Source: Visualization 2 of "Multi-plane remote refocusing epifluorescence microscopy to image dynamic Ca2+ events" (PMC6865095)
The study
The authors build a widefield fluorescence microscope that switches between two focal planes by moving a small mirror, not the sample or objective, and triggers a different laser at each plane. They test it on opened, pinned-flat rat carotid arteries.

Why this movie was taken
It tests the system on live artery loaded with the calcium indicator Cal-520 (5 µM; brighter when calcium rises); the smooth muscle layer was not given its own stain. Left panel, 488 nm: Cal-520 at plane z1, set on the endothelial cells. Right panel, 561 nm: autofluorescence at plane z2, set on the smooth muscle layer, 15 µm away. Colours appear to be an intensity scale (not explained). The "ACh" label presumably marks acetylcholine (0.5 µM), added at 5.5 s in the matching figure. Imaging was at 10 fps; no clock is printed and playback speed is not stated. Scale bar probably 20 µm, as in the figure.

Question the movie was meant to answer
How does the signal in each panel behave before and after acetylcholine, and how do the two panels compare?

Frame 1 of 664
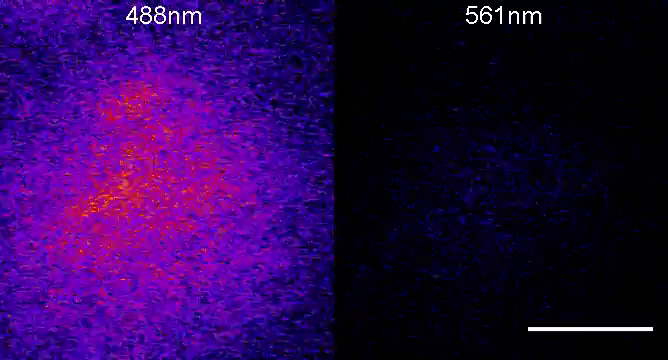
The inner wall of the rat carotid artery is a single sheet of endothelial cells lying over elastic tissue and smooth muscle. In arteries generally, acetylcholine binds endothelial muscarinic (mainly M3) receptors, which act through Gq and phospholipase C to make IP3. IP3 releases calcium from the endoplasmic reticulum, and calcium entry can sustain the rise. The calcium then drives nitric oxide production and opens potassium channels, which relaxes the muscle beneath. The experiment probes the first part of this chain: Cal-520 reports calcium at the endothelial plane, while the plane 15 µm away supplies only autofluorescence, probably in large part from elastin and other matrix. That second signal cannot report muscle calcium, so it serves as a comparison for movement, focus shifts or leakage between channels.

The endothelium appears unstimulated, as no acetylcholine label is present. Its Cal-520 signal is modest and diffuse, with a slightly brighter patch and oblique streak but no clearly outlined cells. This fits loaded cells at low resting calcium, although the streak could equally reflect uneven dye loading or a cell already somewhat active; one frame cannot decide. The fall-off toward the edges probably reflects illumination. The muscle-layer plane is almost dark, showing only weak autofluorescence.

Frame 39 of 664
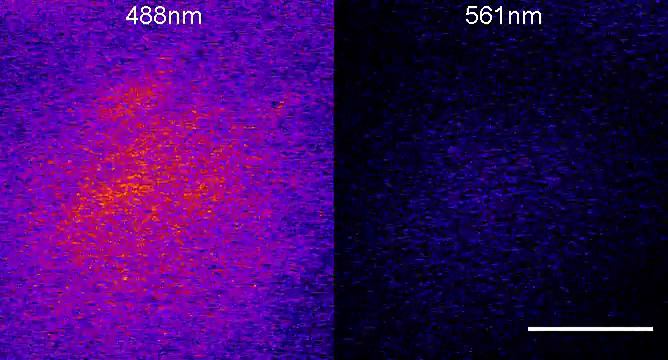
The endothelium still appears to be at rest: no acetylcholine label has appeared, and no cell flashes or passes a calcium wave to its neighbours. The upper patch and the oblique streak of Cal-520 signal stay in the same places throughout. That persistence favours uneven dye loading, or stable differences in cell thickness or resting calcium, over the brief calcium transient considered earlier.

Slowly, the Cal-520 signal becomes slightly brighter and broader, including toward the dim margins. The muscle-layer autofluorescence also creeps up over the same period. Autofluorescence from matrix should not follow calcium, so a gradual, diffuse rise in both planes is better explained by a shared cause, such as a change in illumination, background light or focus, than by IP3-driven release. A small calcium drift in the endothelium cannot be excluded, but this rising baseline means any later response should be judged by its speed, its confinement to cells, and its absence from the autofluorescence plane.

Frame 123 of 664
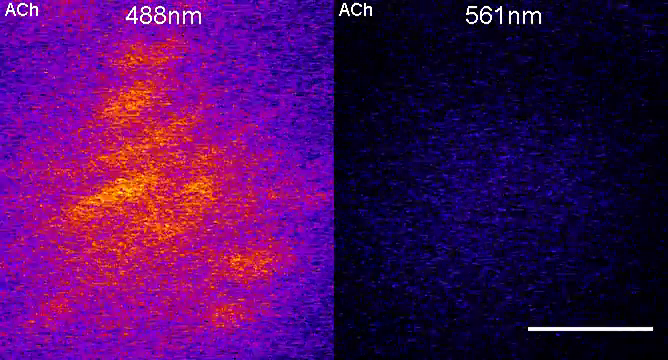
The endothelium has answered acetylcholine with two calcium waves. Within a few frames of the label appearing (about frame 40), Cal-520 signal lights a thin streak reaching in from one margin, then the near end of the oblique cell, and sweeps along that cell in about 4 frames. The small neighbour and the two lower-margin cells follow almost at once. The band above the oblique cell, the upper patch and finally the cell at the upper margin come last, about 12 frames after the oblique cell began.

All fall by about frame 85–95 without quite reaching rest, then rise again more weakly from the same end of the oblique cell. The spread is slower and broadly in the same order, now about 20 frames from first to last. Such cycles fit IP3 receptors releasing stored calcium, inhibition at high calcium, and SERCA refilling.

The sweep within one cell is probably regenerative release. The spread between cells could be coupling, or cells of differing sensitivity firing in turn; in pressurised rat carotid, similar waves were seen and both explanations remained open (PMC4836367).

Muscle-plane autofluorescence shows no matching cell-shaped rise, which favours endothelial calcium over the shared drift. Muscle calcium remains untested.

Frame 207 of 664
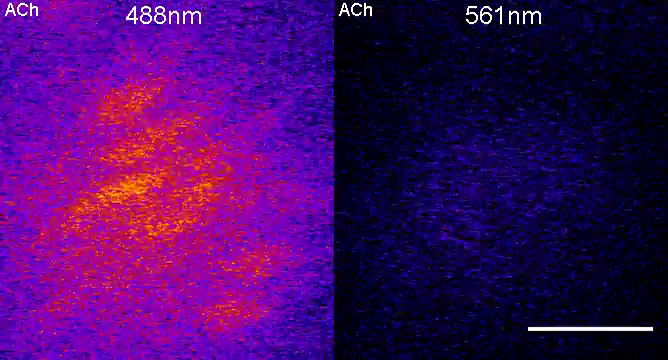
The endothelium keeps cycling, but its cells are falling out of step and each rise is smaller than the last. The oblique cell peaks again near frames 147 and 191, so its cycles are about 42–48 frames apart, roughly 4–5 s if frames are 0.1 s. One of the lower-margin cells and the cell at the upper margin run slightly slower, about 46–56 frames. The lower-margin cell lagged the oblique cell by a couple of frames in the first transient and by about 18 in the third, and is at its low point when the oblique cell peaks near frame 191. The cell at the upper margin fades almost to the surrounding level between its own rises.

The opposite phases therefore seem to grow from a near-shared start, each cell keeping its own pace of IP3-receptor release and SERCA refilling. Any gap-junction coupling is not strong enough to hold these cells together; in pressurised carotid, too, the first acetylcholine waves break up into separate cell events (PMC4836367). The damping may reflect receptor desensitisation, partly emptied stores or calcium settling to a steady level.

Both planes, including areas between cells, also dim together around frame 170 and then recover, so part of that dip is background. Muscle-plane autofluorescence shows that dip but not the cells' cycles.

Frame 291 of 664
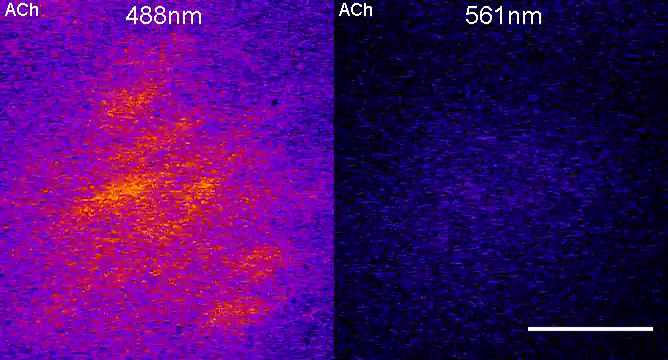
The endothelium's calcium cycles have almost died away into a plateau. A faint further rise is still seen in several cells early in the interval, but there is no new surge. The oblique cell remains the strongest, and it and the two lower-margin cells stay clearly above their pre-acetylcholine level. The band between the oblique cell and the upper patch wavers and ends dimmer, by now little above its surroundings' share of the old resting signal, so not every cell holds an equal plateau. A persistent plateau probably needs calcium entry to balance SERCA uptake and extrusion, because stores alone would run down; the movie does not test this.

Muscle-plane autofluorescence climbs slowly and steadily, without cell shapes or flashes. It rises by about as much in the dark corners as in the centre, which fits an added background better than brighter matrix or a stronger laser. Since the endothelial cells do not climb with it, leakage of their signal is an unlikely cause. It says nothing about muscle calcium.

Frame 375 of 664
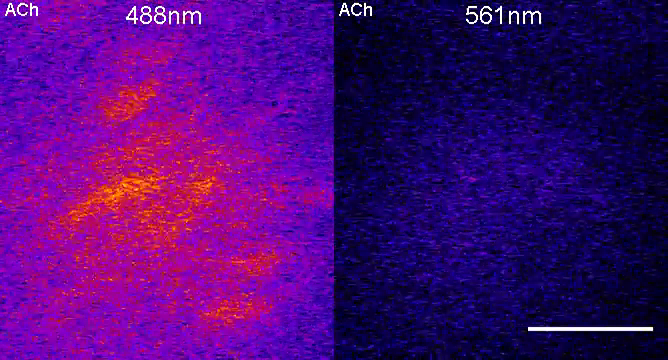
The endothelium is on its calcium plateau, now waning slowly, with no new surge or wave. Cal-520 signal strengthens slightly around frame 305 in most cells, but the areas between them brighten too, so this is not clearly calcium. The band above the oblique cell then fades and stays dimmer, while the oblique cell, its small neighbour and the upper patch persist. One of the two lower-margin cells dims, recovers and weakens again, too slightly to add much to the case for independent cycling.

A slow, uneven decline fits calcium entry and residual IP3-driven release being gradually outpaced by SERCA uptake and extrusion, probably as receptors desensitise; bleaching could contribute. Calling the oblique cell the "strongest" needs a caveat: Cal-520 is not ratiometric and this streak was bright before acetylcholine, so part of its brightness may be dye loading rather than higher calcium.

Muscle-plane autofluorescence stays weak, diffuse and without cell shapes, but its slow climb continues, opposite in direction to the waning endothelial cells.

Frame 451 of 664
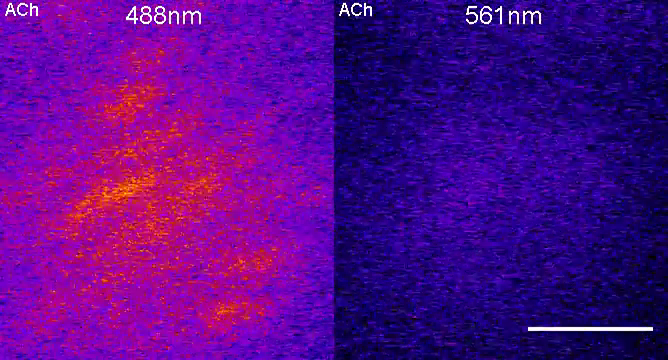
The endothelium holds its acetylcholine-raised calcium signal, with no new surge or travelling wave. The oblique cell weakens only slightly and the two lower-margin cells hold their level, so entry and residual release probably still nearly balance SERCA uptake and extrusion. These cells nevertheless lose contrast by the end, mainly because the glow around them has risen. That is a change in background rather than a sign that calcium fell in those cells.

Muscle-plane autofluorescence shows the larger change: it climbs by about half over the interval, across the whole field and without cell outlines. The last frame is brighter still, but only as a momentary flicker on top of the climb. The endothelial cells do not brighten with it, while the glow between them rises modestly, so a background shared by both planes is the likeliest cause and leakage of endothelial signal is unlikely. Acetylcholine-driven muscle relaxation could shift tissue through the focal plane, but the endothelial cells show no measurable sideways displacement. A small change of depth cannot be excluded.

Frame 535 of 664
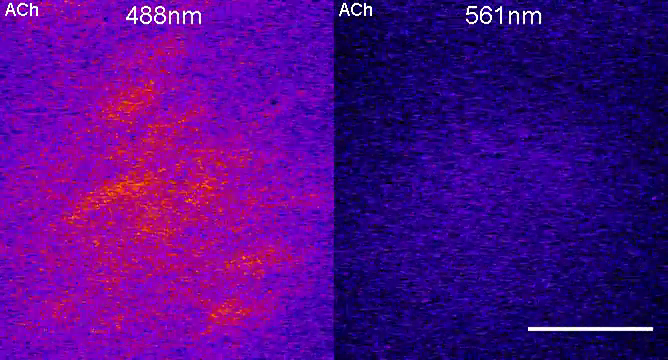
The endothelium's acetylcholine-raised signal is slowly sinking, with no new surge or wave. The oblique cell weakens most clearly and is now only slightly brighter than before acetylcholine, although the glow around it is higher than it was then. Its small neighbour and the upper patch sink as well, while the two lower-margin cells decline only a little and remain far brighter than at rest. The band above the oblique cell brightens briefly near the start, then fades, too little to count as a new calcium cycle. Clearance by SERCA and plasma-membrane pumps probably now slightly exceeds entry and residual release, although bleaching would give a similar slow, shared decline.

In the muscle plane, the momentary flash that closed the last interval has gone, but the underlying autofluorescence stays at its raised level and edges up a little further. It remains diffuse and without cell outlines. A lasting rise could in principle be tissue settling at a new depth, but the endothelial cells keep their places, so a slowly growing background remains the more likely explanation.

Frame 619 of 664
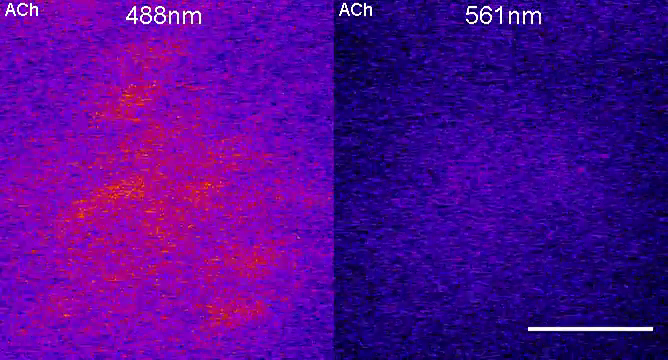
The endothelium's acetylcholine response is still running down slowly, with no new surge or wave, and its cells no longer share one state. The oblique cell, the band above it and the upper patch, all visible before acetylcholine, are back at about their resting Cal-520 brightness or just below it. The two lower-margin cells and the cell at the upper margin, indistinct at rest, stay clearly brighter than they were. A brief strengthening partway through is no more than earlier flicker, and the glow between cells shares it.

In the first group, clearance has probably caught up with release and entry, though bleaching of the indicator would lower them too. Bleaching cannot explain why the second group stays raised. Lasting calcium elevation in those cells could, as could a small change in focus or background across the field.

Muscle-plane autofluorescence continues its slow climb, diffuse and without cell outlines, while the endothelial cells dim. That mismatch again argues against leakage from the endothelial signal, and a growing background remains the likeliest cause.

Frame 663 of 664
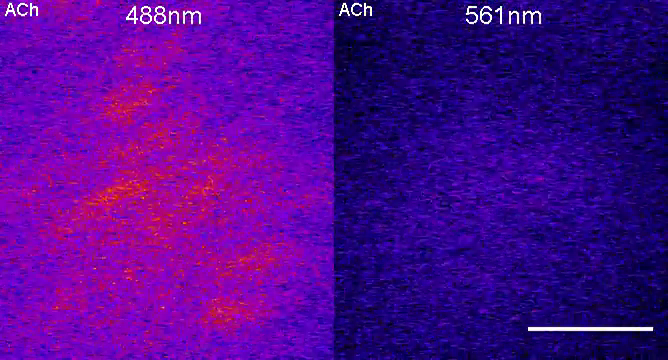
The endothelium ends the recording without a new surge or wave, and with only a slight further dimming. The oblique cell and upper patch finish at about their pre-acetylcholine brightness, while the two lower-margin cells and the cell at the upper margin remain above theirs. Entry and residual IP3-driven release probably still support calcium in that second group. With no washout shown, reversibility is untested, and bleaching and baseline drift leave the size of any remaining elevation uncertain.

Muscle-plane autofluorescence fluctuates diffusely around the highest level of the recording. Its long climb has levelled off but not reversed.

Across the movie, acetylcholine evoked two calcium waves across the endothelium, then smaller cycles that fell out of step between cells, and a waning plateau that lasted longer in some cells than in others. The autofluorescence plane never reproduced those cell-shaped transients, arguing against movement or channel leakage as their cause. Its own slow rise was several-fold and nearly uniform across the field, so it looks like background rather than tissue. It does not show that muscle calcium stayed constant, because nothing in that plane reported it.

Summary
Endothelial cells line the artery. Acetylcholine is known to act through muscarinic receptors, making IP3 that releases stored calcium; calcium entry helps sustain it. Cal-520 reports calcium at the endothelial plane, while the muscle plane supplies only autofluorescence.

Times assume one displayed frame per 0.1 s. The label appears between frames 39 and 41, about 4 s on that assumption rather than the listed 5.5 s, so absolute times are uncertain. At rest (frames 1–39), no cell flashed, though both planes drifted upward. From about frame 43 a calcium wave swept along the oblique cell and reached the last cells about 12 frames (1.2 s) later. A second, weaker wave from the same end began near frame 91 and took about 20 frames. Smaller cycles about 42–56 frames apart followed, falling out of step between cells and fading after about frame 200. A plateau then waned to frame 663. By about frame 619 the oblique cell, the band above it and the upper patch were back near resting brightness, while the two lower-margin cells and the cell at the upper margin stayed raised. Release, entry, SERCA uptake and extrusion would explain this, but none was tested.

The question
Before acetylcholine, the endothelial Cal-520 signal was modest and drifting slowly upward, mainly at the dim margins. Afterwards it rose within about a second as a wave, rose again, cycled with shrinking amplitude (to about frame 200), then waned. Muscle-plane autofluorescence showed no cell-shaped response. Instead it rose before acetylcholine, dipped around frame 170 along with the endothelial background, then climbed to several times its early level by about frame 590 and stayed there. The climb was nearly equal in corners and centre and continued as the endothelial cells dimmed, so it is probably added background, not calcium leakage.

The movie answers the comparison clearly for the fast response, but only partly for the plateau's size, because of drift and possible bleaching. It cannot say whether muscle calcium changed.

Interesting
1. The oblique cell was bright at rest, among the first to respond, and became the brightest responder; both waves entered it from the same end. It may be more sensitive, as M3-rich cell clusters are in rat carotid (PMC4836367), or simply hold more dye: relative to their own dim starts, the lower-margin cells rose at least comparably. A ratiometric indicator, or normalising each cell to its baseline with low and rising acetylcholine doses, would separate these.

2. The cells started almost together and then drifted apart. One lower-margin cell lagged the oblique cell by about 2, 10 and 18 frames in successive cycles, reaching nearly opposite phase near frame 191. Neighbours probably keep their own pace, with coupling too weak to lock them. Confidence is moderate, from few cells over three or four cycles. Traces from many cells with repeated acetylcholine additions would test it; gap-junction blockers would help less, because carbenoxolone and 18β-glycyrrhetinic acid may have other effects on calcium (PMC4836367).

3. The lower-margin cells and the cell at the upper margin stayed raised to frame 663, while the oblique cell, the band and the upper patch returned to about resting brightness. Cells may differ in calcium entry or receptor desensitisation. Bleaching alone would not leave some cells raised, but focus or background changes across the field could contribute, so confidence is low to moderate. Removing external calcium during the plateau, washing out acetylcholine, and imaging unstimulated controls would help.

